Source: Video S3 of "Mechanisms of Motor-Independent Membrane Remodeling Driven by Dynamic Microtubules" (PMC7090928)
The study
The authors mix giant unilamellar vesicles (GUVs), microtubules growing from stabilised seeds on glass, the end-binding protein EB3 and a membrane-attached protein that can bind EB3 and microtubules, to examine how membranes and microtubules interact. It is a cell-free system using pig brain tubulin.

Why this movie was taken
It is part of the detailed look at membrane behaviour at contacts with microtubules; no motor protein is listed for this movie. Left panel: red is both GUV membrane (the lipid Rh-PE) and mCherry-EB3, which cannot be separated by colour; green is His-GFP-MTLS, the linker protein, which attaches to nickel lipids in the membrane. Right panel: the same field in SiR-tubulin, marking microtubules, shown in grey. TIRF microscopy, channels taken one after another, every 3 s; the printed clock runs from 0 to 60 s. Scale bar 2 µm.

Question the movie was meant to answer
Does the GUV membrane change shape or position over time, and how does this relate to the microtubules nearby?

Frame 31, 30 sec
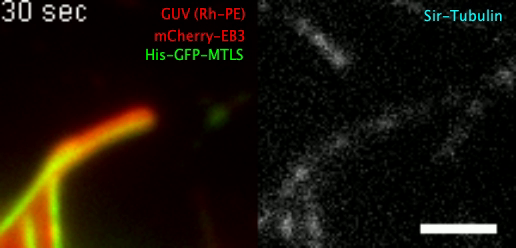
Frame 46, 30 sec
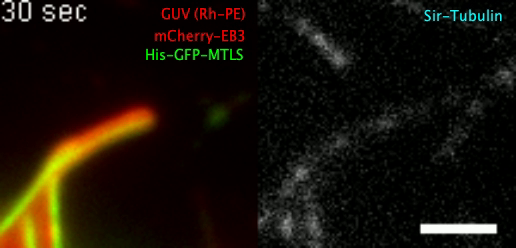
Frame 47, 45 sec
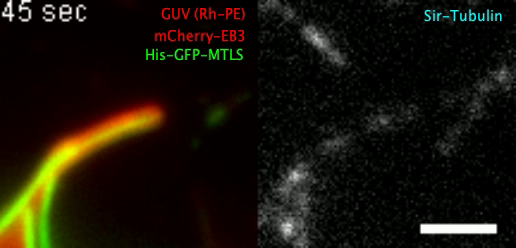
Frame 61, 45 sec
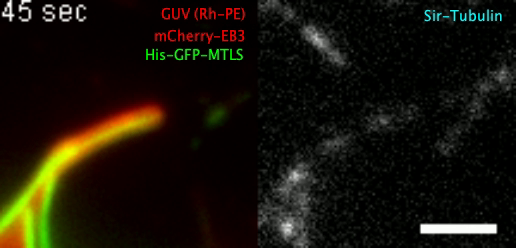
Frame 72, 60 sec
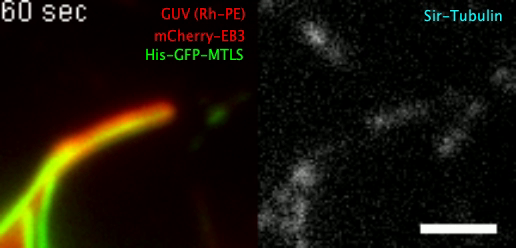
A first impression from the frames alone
Membrane peels from a microtubule while the linker signal stays behind. Seen: between 30 and 45 s this edge bows inward with its tubulin, then membrane/EB3 signal falls strongly on the outer line while MTLS stays strong. The state persists at 60 s when the line hardly moves, so channel timing alone does not explain it. Known: His-tag to nickel-lipid attachment is reversible, and MTLS can bind EB3 or microtubules. Inference: under load the weak link may be protein-to-lipid, so linker stays on the shaft. Alternatively, a very thin, linker-rich membrane strip remains. Loss of red signal may also partly reflect EB3 loss or bleaching.

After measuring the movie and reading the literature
Red membrane signal leaves a linker-bright microtubule line
At one edge of one vesicle the red membrane-or-EB3 signal pulls back from a microtubule while the linker protein stays bright, apparently for minutes; this speaks against linker simply stranded on a bare microtubule, but membrane on that line was not directly shown.

A vesicle on microtubules shows a red patch bordered by green, linker-coated microtubules. At one edge in Video S3 (one event), the microtubule bows inward by about 13 pixels between 30 and 45 s while the red edge retreats about 25. Red on the line drops from 174 to 67 and linker only from 231 to 211; at 60 s they are 65 and 214. Tubulin remains. Only five images exist, but the late two agree, and red elsewhere is steady. The observation is sound.

What it means needs tests these files do not allow: lipid and EB3 in separate colours, height, and bleaching of the linker. The one direct test available, red on the line above the blur of the patch edge, was marginal. Membrane on the line is therefore not shown.

The indirect evidence nevertheless speaks against linker stranded on a bare microtubule. The authors measured a dwell of 0.6 s on the lattice. In the same S3 frames a free microtubule with at least as much tubulin shows no linker signal at all, while the line shows about 200. In Video S2, which by shape contains the same corner (identity inferred), a red-poor line keeps its linker for over three minutes, although two lines merge there. Haze beside the patch, probably vesicle wall, doubles in green with little red, so low red need not mean no membrane. A narrow or raised linker-rich membrane contact explains this best, at about 60%. It was the first reader's alternative, not the first choice. Loss of EB3 from the red mixture may account for much of the drop.

Several results limit the claim. Red on the S2 line falls unevenly to near free-microtubule values. A threshold-free comparison around the S2 vesicle finds only a modest late linker excess, 11-18 versus 4-7, confined to the first 12 pixels outside the patch. The increase in red-poor segments depends partly on a fixed threshold and their share does not rise steadily, so I no longer use it. No second vesicle shows the event; S4 was uninformative and S5 only viewed.

The paper reports contact enrichment, thin long tubes and tube detachment, and shows green necks in Fig 2C without comment. Fig S2B shows red only. I found no description of the separation. It remains one modest example of known adhesion behaviour with an untested cause.

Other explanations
1. Loss of EB3, or of glass-adherent membrane, from the red mixture with some vesicle membrane still there: about 20% as the main cause of the red drop; overlaps with the best explanation and cannot be separated from it. For: red-poor haze. Against: nothing decisive.
2. Linker retained on a bare microtubule after leaving lipid (first reader's first choice): about 10%. For: little red above blur. Against: 0.6 s dwell, persistence, GFP 0 on a free microtubule in the same frames. Would need local re-supply or clustering.
3. Height in the TIRF field, colour-dependent depth or display scaling as the sole cause: about 8%; likely contributor. For: unknown contrast. Against: green and tubulin stay bright.
4. Channel delay, registration or bleaching: about 1%. Against: checks.
5. Bundled microtubules or green haze alone: about 1%. The line is a peak above haze, but bundling was not excluded by tubulin intensity.

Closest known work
PMC7090928 (source; the only paper opened). Same: linker enriched at vesicle-microtubule contacts, weak on free microtubules, 0.6 s dwell, longer tubes thinner, membrane detachment. Left as new: one described example of the red patch retreating from a still linker-bright shaft, apparently lasting minutes. Seen only as search abstracts, not opened: PMC10200693 (ESCRT structures left on the support with membrane patches), PMC4557341 (KIF1A tubes around microtubules), PMC4625048 (His-GFP binding to Ni-NTA vesicles); no comparison is claimed from them.

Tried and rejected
Rejected as causes: bleaching, channel delay, fixed registration shift, repeated frames. Red shoulder as proof of a strip: marginal, not claimed; earlier patch edges served as reference. Withdrawn from the first version: the rise of red-poor segments from 3 to 24 as evidence of spread. The count uses a fixed GFP threshold (70) while green rises overall, runs 3, 1, 4, 11, 21, 24, and the red-poor share of bright pixels is 31, 17, 29, 44, 49, 40% (calculated), so it is not a steady rise. The mean of 119 for those pixels is biased by the same threshold; the threshold-free test is weaker. S2 GFP is G minus B in compressed video. S4 test was uninformative: no case was recognisable, so it is not evidence of absence.

